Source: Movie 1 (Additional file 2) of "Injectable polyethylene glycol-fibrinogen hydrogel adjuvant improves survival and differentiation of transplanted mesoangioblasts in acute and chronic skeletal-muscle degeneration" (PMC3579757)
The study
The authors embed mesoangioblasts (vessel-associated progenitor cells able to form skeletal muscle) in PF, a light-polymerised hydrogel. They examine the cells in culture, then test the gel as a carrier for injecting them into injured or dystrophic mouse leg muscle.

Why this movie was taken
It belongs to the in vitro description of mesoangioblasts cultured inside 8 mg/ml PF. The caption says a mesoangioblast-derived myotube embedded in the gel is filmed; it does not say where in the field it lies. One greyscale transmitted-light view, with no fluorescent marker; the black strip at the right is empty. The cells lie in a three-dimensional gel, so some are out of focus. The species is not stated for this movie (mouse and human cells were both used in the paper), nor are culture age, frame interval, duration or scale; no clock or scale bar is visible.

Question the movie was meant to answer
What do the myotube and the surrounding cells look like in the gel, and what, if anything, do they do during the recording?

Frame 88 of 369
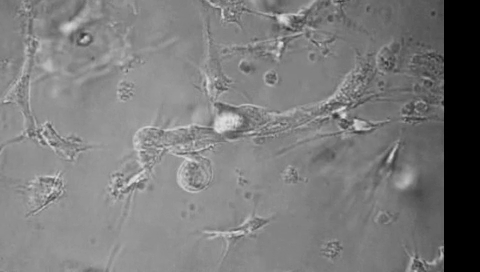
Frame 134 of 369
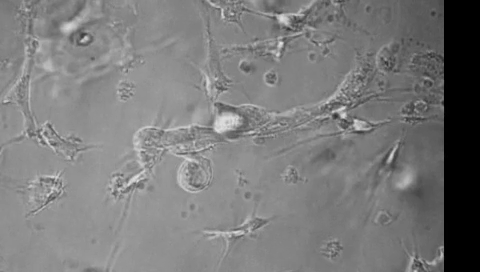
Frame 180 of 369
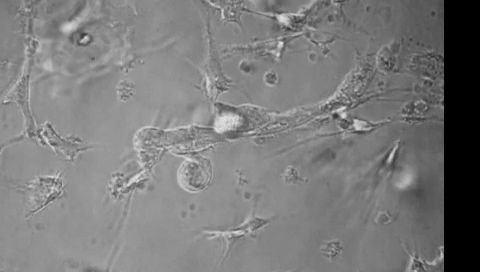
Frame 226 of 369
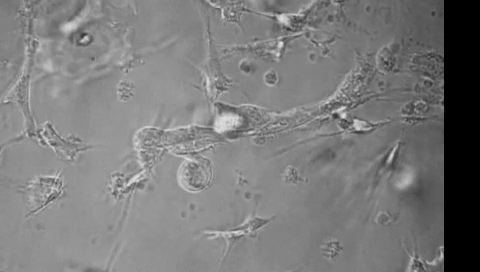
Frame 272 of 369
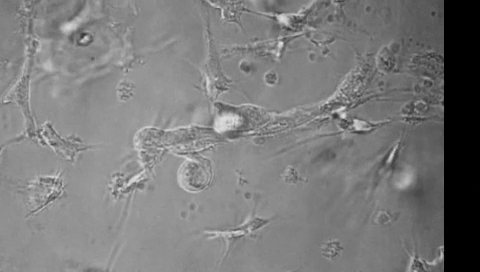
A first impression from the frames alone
Shortening is concentrated in the middle of the cord while the granular part rides along as a block. Seen (tracked in the notes): the granular part moves toward the middle with its granules keeping their arrangement, while the bright rounded body hardly moves along the cord. Inference: the middle is the motor and the granular part is a passive or stiffer load. It may lack mature myofibrils, or be a separate cell fused or firmly joined to the cord. A nearly stationary middle alone would also occur in a symmetric contraction; the block-like motion of the granular part is the informative observation.

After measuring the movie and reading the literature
Twitching muscle cord shortens mainly in its middle
In one gel-grown muscle cord, all ten of its ten visible twitches shorten the stretch around a bright rounded body by about one percent, while the granular part to the right is pulled inward with no consistent shortening along its own length; why is untested.

The cord twitches ten times between frames 77 and 356, while off-cord cells hardly move. Displacements are under one pixel, so each twitch was registered against nearby rest frames.

What could not be tested comes first. There is one cord, one focal plane, no marker and no force measurement, and the only other movie is a focus sweep. Cause is therefore inference.

The main observation stands: in 10 of 10 twitches the stretch around the bright body shortens, by 0.63-1.24 px (mean 0.89±0.07), against -0.03±0.02 in 17 quiet pairs. It also widens by 0.3%. The bright body moves only 0.09 px along the cord, while the left cord moves in by 0.5 px and the right by about 0.45 px. The granular part moves in without consistent axial shortening: 3, 4 and 6 of 10 twitches for three outlines. The same fit recovers an imposed 0.8% shortening.

Several results count against the original wording. The granular part is not rigid: its displacement falls outwards from 0.42 to 0.24 px and it narrows by 0.5% across. Whether it is stretched is unclear: the profile says yes in 9/10 twitches, affine fits in 7, 6 and 4 of 10. For the left cord, the profile gives no net shortening (5/10), but affine fits give shortening in 8-9 of 10.

Compression was tested. Steps do not follow block edges, and an evenly shortening synthetic cord, raw or encoded, did not reproduce the real profile. The sharp step beside the bright body may still be exaggerated, and tilt cannot be excluded.

The interpretation is partly supported. A rod with an active middle fits better than an evenly active rod in 10/10 twitches (0.045 versus 0.159 px). But an evenly active rod with stiffer outer parts fits almost as well (0.061). So the movie shows where net shortening happens, not whether the granular part lacks force, is stiffer, or is another cell.

The source paper reports only that myotubes contract. Uneven contraction along myotubes is already acknowledged, and non-contractile lesions lengthening beside shortening sarcomeres have been measured. What remains new is the strain profile of this single cord, a modest case of a known kind. Next test: calcium imaging and faster recording, then alpha-actinin, MyHC, membrane and nuclear staining of the same cord.

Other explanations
1. Even activation with stiffer or thicker outer parts (0.35). For: fits at 0.061 px; outer parts look thicker. Against: middle-active better in 9/10; profile lengthening of the outer right path, though weak.
2. Even contraction, still in the middle only by symmetry (0.05). Against: worst fit in 10/10 twitches. A synthetic evenly shortening cord gave left 0.13, middle 0.50, right 0.13 px, whereas the real cord gave 0.03, 0.89, -0.22.
3. Codec artefact as whole cause (0.05). Against: steps do not pile up at 16-px block edges; after three of the encodes the synthetic even cord still shortened on the right (0.05-0.24 px) and never lengthened on average. For: no keyframe falls inside a twitch, motion is sub-pixel, and heavy compression did distort the synthetic profile. The sharp step at x=198-212 may be exaggerated (0.3). The original codec and its settings are unknown.
4. Tilt or depth change in the middle (0.1). For: bright body out of focus, middle sharpness falls 2% (0.980±0.004). Against: the middle widens. Untestable in one plane.
5. Granular part is a separate attached cell (0.35), or lacks working myofibrils (0.3). Not exclusive of the above; both untested.

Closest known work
Nearest opened: PMC4726327 (passages). In stimulated C2C12 myotubes, lesions lengthen during contraction while neighbouring sarcomeres shorten (lesions from 23 cells). Same: shortening and non-shortening stretches in series within a myotube. Differs: marked micrometre lesions in 2D; here a large unstained region in a 3D gel, spontaneous twitches.
PMC10427763 (opened, passages): cites heterogeneity of contraction along the muscle cell as the reason to track myonuclei. So uneven contraction is already acknowledged; no such map in the passages read.
PMC7351515 (opened, passages): modelled muscle with lengthened sections under external loads, and ends shortening less than the middle. A mechanical alternative to missing force.
PMC6141091 (opened, passages): spontaneous contraction in PEG-fibrinogen, no strain map in the passages read.
PMC4403043 (opening only); PMC10808998 (opening only).
Left as new: only the strain profile of this one mesoangioblast cord.

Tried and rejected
Even contraction: rejected, 10/10. The first unbounded even fit gave absurd parameters, redone with bounds. Codec as sole cause: rejected. Stage drift: rejected, control cells still. Order of activation: not resolvable, onset takes one or a few frames and frames repeat. My own earlier claims withdrawn: that the left cord is as block-like as the granular part (affine fits shorten in 8-9/10), that stiffness is a weak rival (fit 0.061 versus 0.045), and that outer lengthening is secure.

